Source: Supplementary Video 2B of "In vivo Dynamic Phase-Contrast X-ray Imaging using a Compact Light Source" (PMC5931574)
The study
The authors use propagation-based phase-contrast X-ray imaging (25 keV) at a laboratory compact synchrotron source to film respiratory processes in mice, including delivery of liquid to the airways.

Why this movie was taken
It is one of two films of liquid dosing into one nostril of a live, anaesthetised, spontaneously breathing C57BL/6 mouse, held head-high and not ventilated. The tip of a pump-driven micro-syringe sits just above the nose. The fluid is a mixture of iodine contrast agent (strongly X-ray absorbing) and Sky-Blue dye, a stand-in for a respiratory treatment. Grey shows the X-ray projection: dense skull bone is dark and phase contrast outlines airway edges. Pseudo-colour shows the intensity difference from a pre-delivery frame, marking fluid location. Single panel. From the file order this is probably mouse M02 (40 µl in 250 s) rather than M01 (20 µl in 500 s), but the caption does not say. Images were captured at 2 Hz with 100 ms exposures; the movie's frame interval, start time and scale are not given.

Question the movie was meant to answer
Where is the fluid in the head, and how does its distribution change over time during dosing?

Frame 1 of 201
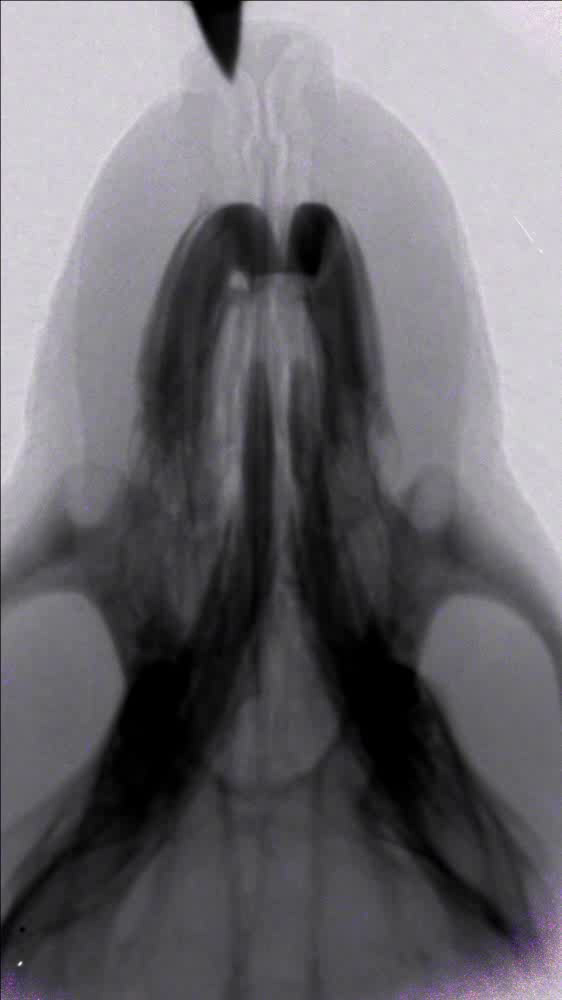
The nose of this anaesthetised mouse is at its pre-dose baseline, with air-filled passages and no detectable test fluid. Mice breathe almost entirely through the nose. Each inspiration draws air through the nostrils and narrow vestibules, along either side of the septum and over the mucosa-covered turbinates, then back to the nasopharynx. This folded lining warms, moistens and filters the air, and its ciliated regions carry mucus and trapped material away, mostly toward the throat to be swallowed.

The paired passages show as fine, bright-edged channels flanking the septum at the snout tip, because air meets soft tissue there. Farther back they are overlaid by the strongly absorbing incisors, jaws and, probably, molars, so depth is lost and the exact turbinate or sinus will be hard to assign.

The syringe tip sits over one nostril, but no coherent difference signal lies along either airway; the sparse speckle at the image corners is most likely noise. The experiment asks whether dosed liquid stays in the vestibule, spreads deeper or crosses sides. Gravity in the head-high posture, capillarity in narrow gaps and inspiratory airflow could all draw it inward, while exhalation or sneezing could expel it.

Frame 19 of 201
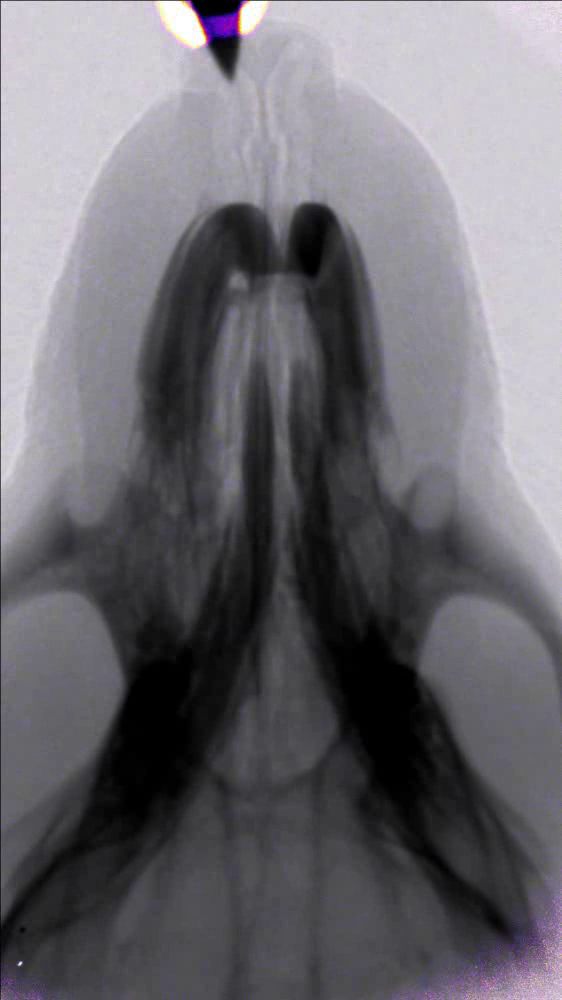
No fluid has detectably entered the mouse's nose yet: the vestibules and the channels beside the septum keep their air-tissue edges and show no coherent difference signal, so the mucosa is probably still undosed. The iodine-dye mixture is instead collecting on the outside of the syringe tip. It first appears at the upper limit of view by frame 7 and creeps down both sides of the tip until frame 18. At frame 19 it swells and drops abruptly, mainly on the side away from the septum, still leaving the tapered end uncovered. The weaker signal across the middle probably reflects the tip's own strong absorption rather than less liquid.

Surface tension is probably holding a drop on the wetted tip while pumping enlarges it; the sudden descent suggests its weight is starting to win. The liquid may have climbed from the opening or leaked higher up; its origin is out of view. Inspiratory airflow cannot carry this fluid inward until it reaches the nostril, so entry may come as a drop rather than a smooth trickle. The delay therefore reflects delivery, not airway clearance.

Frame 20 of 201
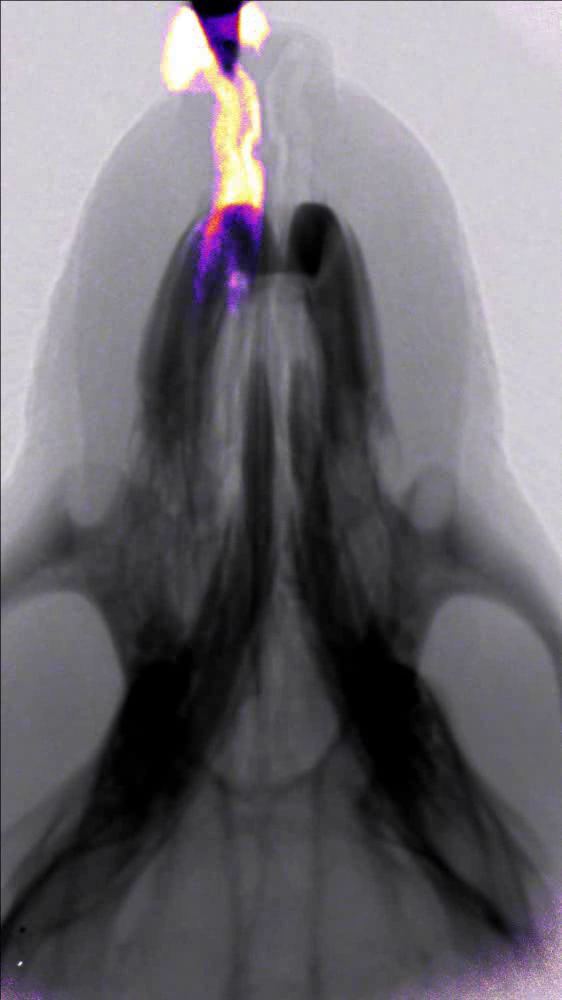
The dosed nostril has taken in its first liquid as a sudden bolus, supporting the earlier expectation of a drop rather than a trickle. Within one frame interval, iodine signal spans the anterior passage from nostril to incisors, with weaker strands continuing beyond. The drop also grew, roughly doubling its visible area beside the tip on the side away from the septum, and hung down to the nostril rim. Contact with that wet rim probably opened the way, and capillarity, gravity and perhaps an inspiration then pulled liquid in. Mucociliary transport, typically millimetres per minute, is far too slow, and the vestibule's squamous lining lacks cilia.

The septum is containing the dose: its side of the signal follows the airway's scalloped wall, while the opposite passage stays clear. The deeper strands, one lateral and one nearer the midline, suggest liquid dividing between mucosal folds. The abrupt dimming at the incisors probably reflects absorption by the tooth, not a sharp fall in liquid. A large drop still hangs outside, so more is likely to follow. This side's airflow is probably impeded, leaving the other nostril to carry more.

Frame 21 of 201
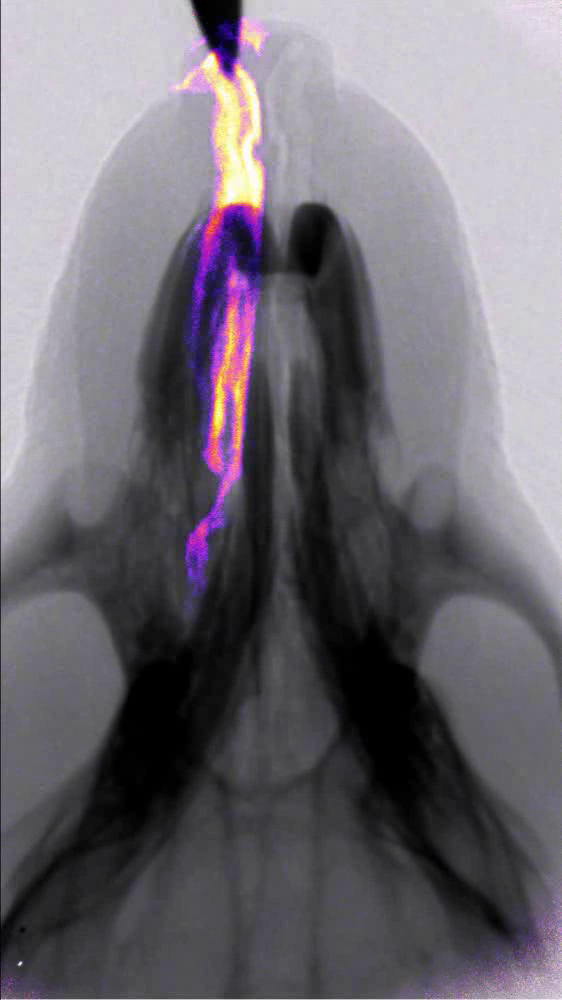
The rest of the hanging drop has been drawn into the dosed nostril and has driven the liquid deep among the turbinates. The syringe tip is almost bare, with only thin wisps at the nostril rim, yet the anterior passage stays strongly loaded, so the drop has fed the advance. Behind the incisor, iodine now fills two parallel tracks separated by a weaker strip, probably the air channels on either side of a turbinate. Capillary wicking along wet mucosa, helped by gravity and perhaps inspiration, fits this jump within one frame interval better than mucociliary transport.

The leading strand narrows, then turns outward to about the front of the orbit. This suggests a lateral channel, possibly toward the maxillary sinus, rather than the midline route to the nasopharynx, although the projection hides depth. The opposite side remains clear, so the septum still confines the dose, and no signal is detectable in the nasopharyngeal region.

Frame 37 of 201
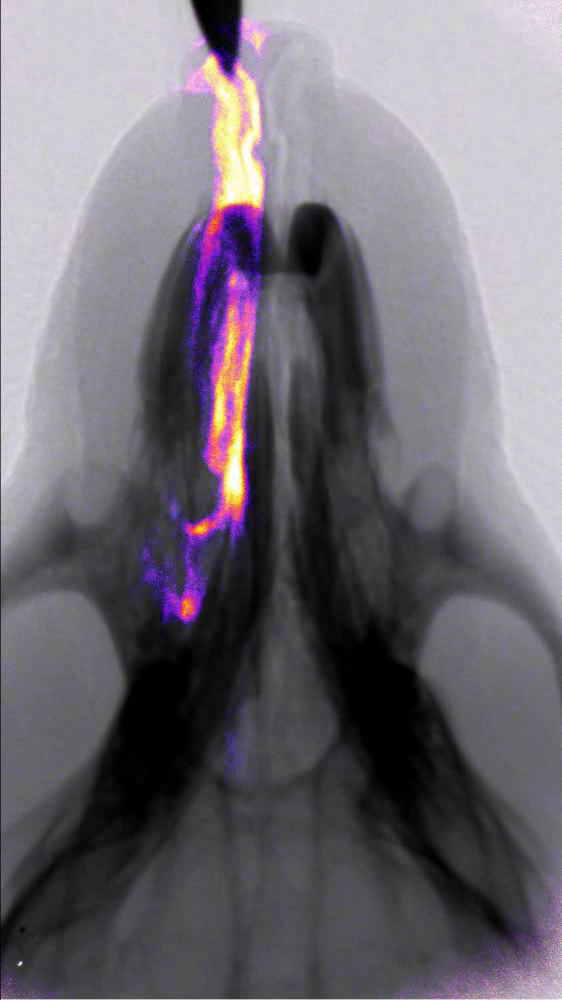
The dosed nasal airway has changed from sudden filling to slower redistribution, and some liquid may now have reached the nasopharynx. The strand feeding the lateral channel thinned almost to a break by frame 24, while its detached liquid pooled at the channel's lower end. That suggests capillary necking followed by gravity drainage in this head-high animal. The channel nearer the septum then filled at its back end and reconnected with the strand by about frame 32.

From the lateral pool, a faint rim spread around a clearer centre, suggesting a film wetting the walls of an air-filled recess, which strengthens the case for the maxillary sinus or a neighbouring lateral recess. No new drop hangs from the tip, so pumped liquid probably now enters through a continuous liquid bridge at the nostril.

A faint patch beside the midline, far behind the main column, is new at frame 37. Inspiratory airflow or a thin film hidden by dense bone could have carried liquid there, but later frames must confirm it. The opposite passage remains clear.

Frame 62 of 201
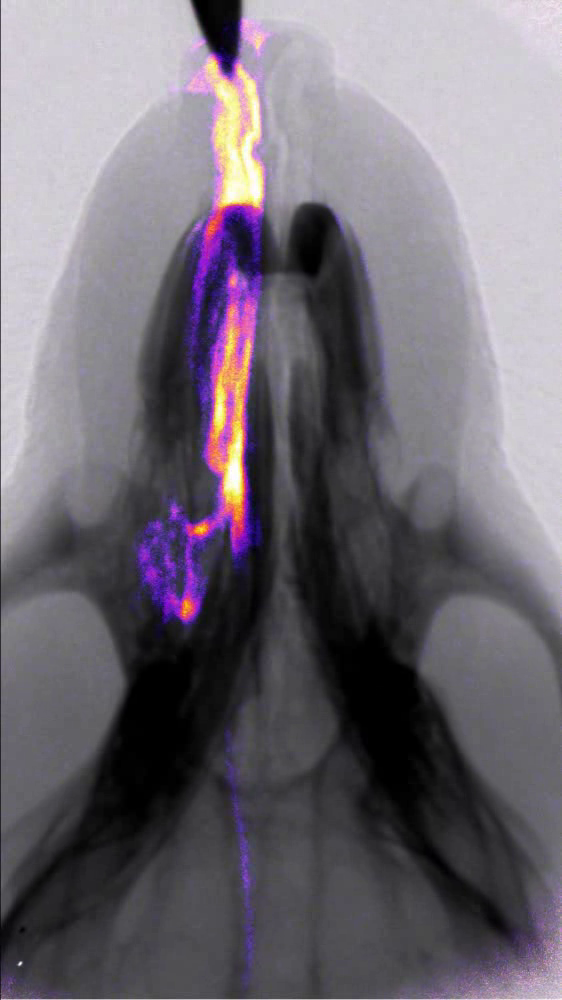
The dosed nasal airway has now drained a discrete pulse of liquid toward the throat, confirming that the earlier faint patch was real. From that patch, a rivulet advanced backward beside the midline, its front nearing the limit of view by frame 45. By frame 49 the thick pulse had gone, leaving a thin trail that persists.

The rivulet follows one of the paired lines that are probably the nasopharynx's side walls. The liquid therefore seems to run as a wall film, leaving most of the lumen open for breathing. Gravity in this head-high animal, perhaps aided by inspiration, fits the pulse better than ciliary transport alone. Its link to the main column is hidden by dense bone, and any swallowing or aspiration lies out of view.

Meanwhile, liquid spread across the lateral recess, turning its rim into a mottled patch, probably as its walls became wetter. The track nearer the septum also crept backward, while the anterior passage stayed loaded and the opposite side clear.

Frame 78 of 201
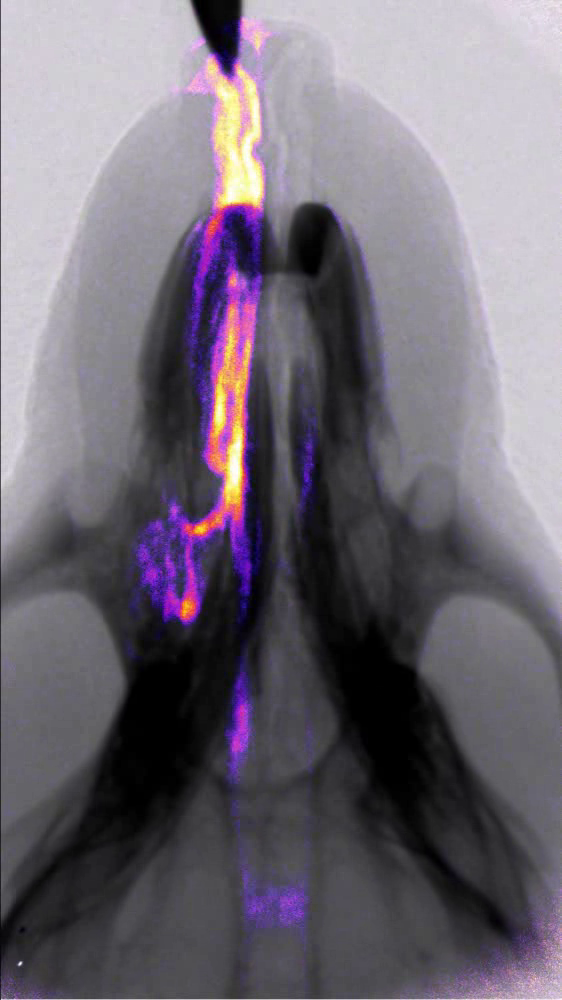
The dose has reached the other side of the nose, probably by travelling forward around the back of the septum. At frame 63 part of the dosed-wall rivulet spreads into the nasopharyngeal lumen as a thin sheet. By frame 64 almost the whole rivulet has gone and a compact patch sits far forward at the midline, touching the opposite passage; by frame 65 a strand marks that passage at mid-depth. Expired air probably swept the film forward, since gravity would carry it to the throat and cilia are too slow. That nostril stays clear; a very faint trace behind it could be thin film or slight head movement.

Loose liquid then shuttles at the front of the nasopharynx: a patch sits forward at frame 68, farther back at 69 and forward again at 70. By frame 71 it has gone and thin films line both nasopharyngeal walls, so some liquid probably went throatward. A new pulse then gathers along the dosed-side wall, and at frame 78 a band bridges the two walls farther back. This supports the lines being the nasopharynx's sides. Surface tension may have joined the films into a plug, though the projection cannot show whether it blocks airflow.

The lateral recess barely changed, while the main column kept extending backward.

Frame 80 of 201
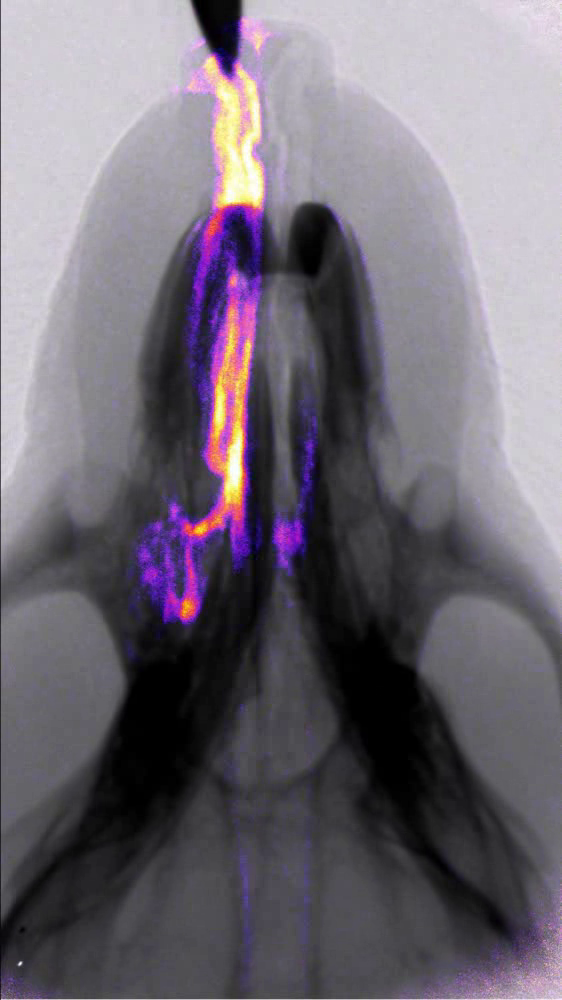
The nasopharynx has lost its liquid bridge, and some of that liquid was probably carried forward, against gravity, into the opposite nasal passage. The band far back is gone by frame 79, when a diffuse patch spans the front of the nasopharynx beside the dosed-side pulse. By frame 80 both have gone. A compact patch now sits much farther forward, just across the midline, and meets a stronger iodine signal in the opposite passage, nearly double that of one frame earlier.

Over these three consecutive frames the signal steps forward by similar distances, which fits expired air pushing a plug or broken film toward the nose. With the dosed side loaded, air would favour the more open passage. This repeats the sequence of frames 63–65 and strengthens the case for liquid crossing behind the septum. Still, a whole breath could pass between samples, so each patch need not be the same liquid; the band could instead have drained or been swallowed.

Thin films remain on both nasopharyngeal walls, and the dosed-side track nearest the septum has lost its trailing end. The anterior passage and lateral recess barely changed, so airflow seems to move mainly the loose liquid farther back.

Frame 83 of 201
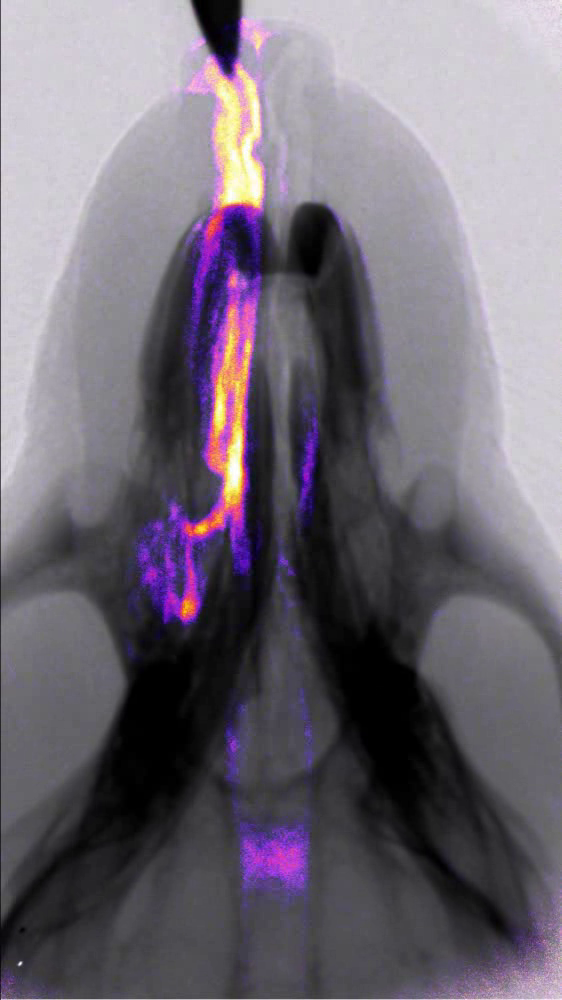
The nasopharynx has formed a liquid bridge again, showing that its wet walls can close repeatedly while liquid keeps arriving. The compact midline patch is gone by frame 81, leaving a thin broken trail that runs back from its position toward the undosed-side wall. This suggests some of that liquid drained backward, and it supports a connection between the sides behind the septum.

The wall films strengthen slightly by frame 82, mainly on the dosed side. At frame 83 a band suddenly spans both walls, and the films on its throat side are much fainter. Surface tension probably gathered the films into a plug, as in other narrow, liquid-lined airways, though a plug arriving from elsewhere between frames is possible. Its signal curves inward at front and back, as menisci would, but the projection cannot prove full blockage.

A small bead gathers on the dosed-side wall farther forward, so drainage probably continues. The opposite passage keeps its strand, and the main column and lateral recess barely change.

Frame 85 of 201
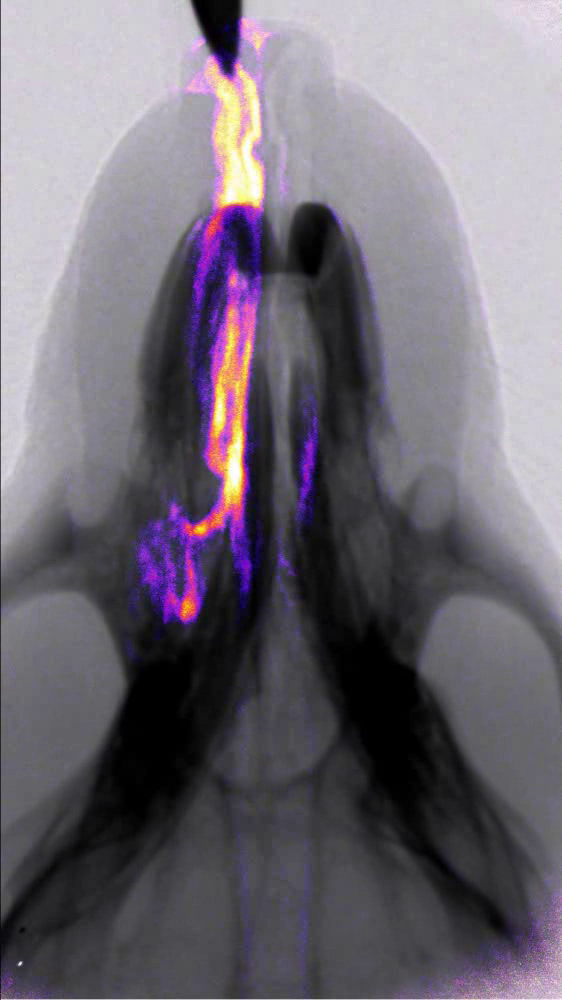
The nasopharynx has cleared its second liquid bridge, and this time the liquid probably went on toward the throat. The band, the bead on the dosed-side wall and most of both wall films are gone by frame 84. Only faint traces line the walls at frame 85, mostly farther back. Unlike at frame 80, no new patch appears nearer the nose. The strand in the opposite passage only continues a gradual strengthening that began before the bridge, with no jump as it cleared, so forward displacement by expired air is less likely here.

The bead lay on the nasal side of the band, yet both vanished within one frame interval, so simple drainage of the plug is not enough. A strong inspiration or a swallow could have swept the segment, but neither is visible and the liquid's destination is out of view.

The dosed-side track nearest the septum creeps slightly backward again, while the anterior passage and lateral recess keep their load. These remain a reservoir that could rewet the nasopharynx.

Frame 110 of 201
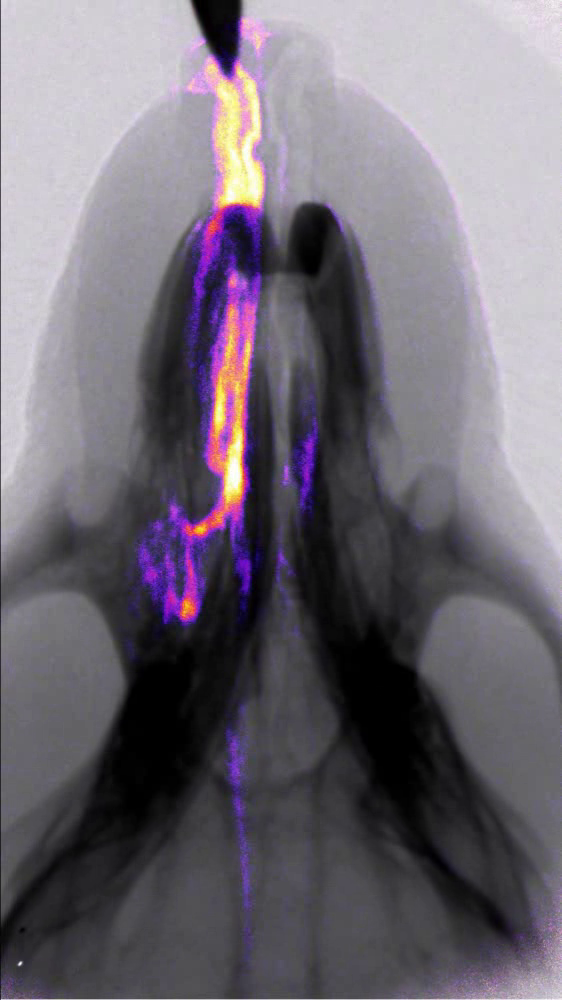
The nasopharynx is being rewetted and cleared in cycles, and its loose liquid still moves toward the nose as well as the throat. A bead on the dosed-side wall at frame 88 stretches into a rivulet by 89 that lasts to frame 95, with a much fainter film on the opposite wall. At frame 96 the rivulet has nearly gone and a compact patch sits near the midline at the front of the nasopharynx, as at frames 63–64; expired air probably swept it forward. By frame 97 the patch has gone too, leaving faint films on both walls.

At frame 100 a faint, long band spans both walls far back, and it has gone by 101. Its weak signal suggests less liquid than in the plug at frame 83, or a plug moving during the exposure. The dosed-side rivulet rebuilds from frame 100 to 110, while the other wall stays almost clear.

The dosed-side track nearest the septum also loses some of its trailing end by frame 97, suggesting that it feeds the rivulet, although dense bone hides the connection. Slow seepage followed by abrupt removal fits gravity-fed drainage interrupted by airflow or a swallow, though neither is visible. The opposite passage's strand holds steady, so little of this liquid stayed there. The anterior passage and lateral recess hold their load, with pumping probably replacing much of what drains.

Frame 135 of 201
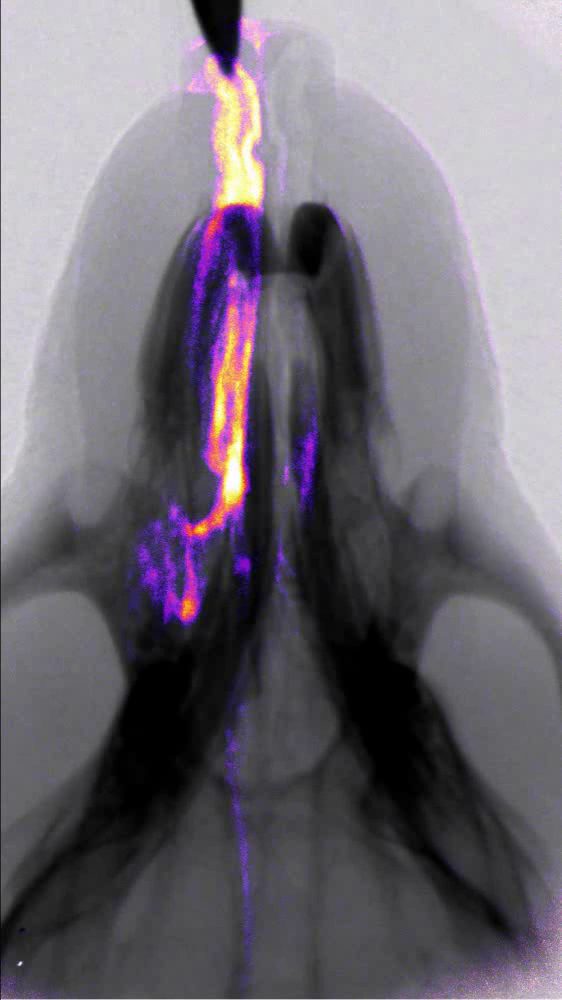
The nasopharynx has closed with liquid once more, and the sequence suggests a plug moving toward the throat. The dosed-side rivulet thickens to frame 112. At frame 113 a band spans both walls in mid-nasopharynx, with a thick bead just ahead of it on the dosed-side wall. At 114 a stronger band sits at the limit of view, its nasal edge concave, as a meniscus wetting both walls would be; by 115 it has gone.

At frame 113 the rivulet on the throat side of the band has nearly vanished, while a thin film has appeared on the opposite wall there. The plug may therefore first have come forward from beyond view, collecting the rivulet and coating the far wall, before being drawn back. That reversal would suit breathing but was not captured. Whether the plug was then inhaled, swallowed or simply drained onward cannot be seen.

The rivulet is back by frame 114, then weakens by 123, partly recovers by 125 and is again somewhat fainter by 135, with no further bridge in view. The dosed-side track nearest the septum loses its link to the main column and shrinks to a small bead, which fits it feeding the rivulet, although the route stays hidden by bone. The anterior passage, lateral recess and opposite strand barely change; the recess is probably a dead-end pocket that traps liquid out of the main drainage path.

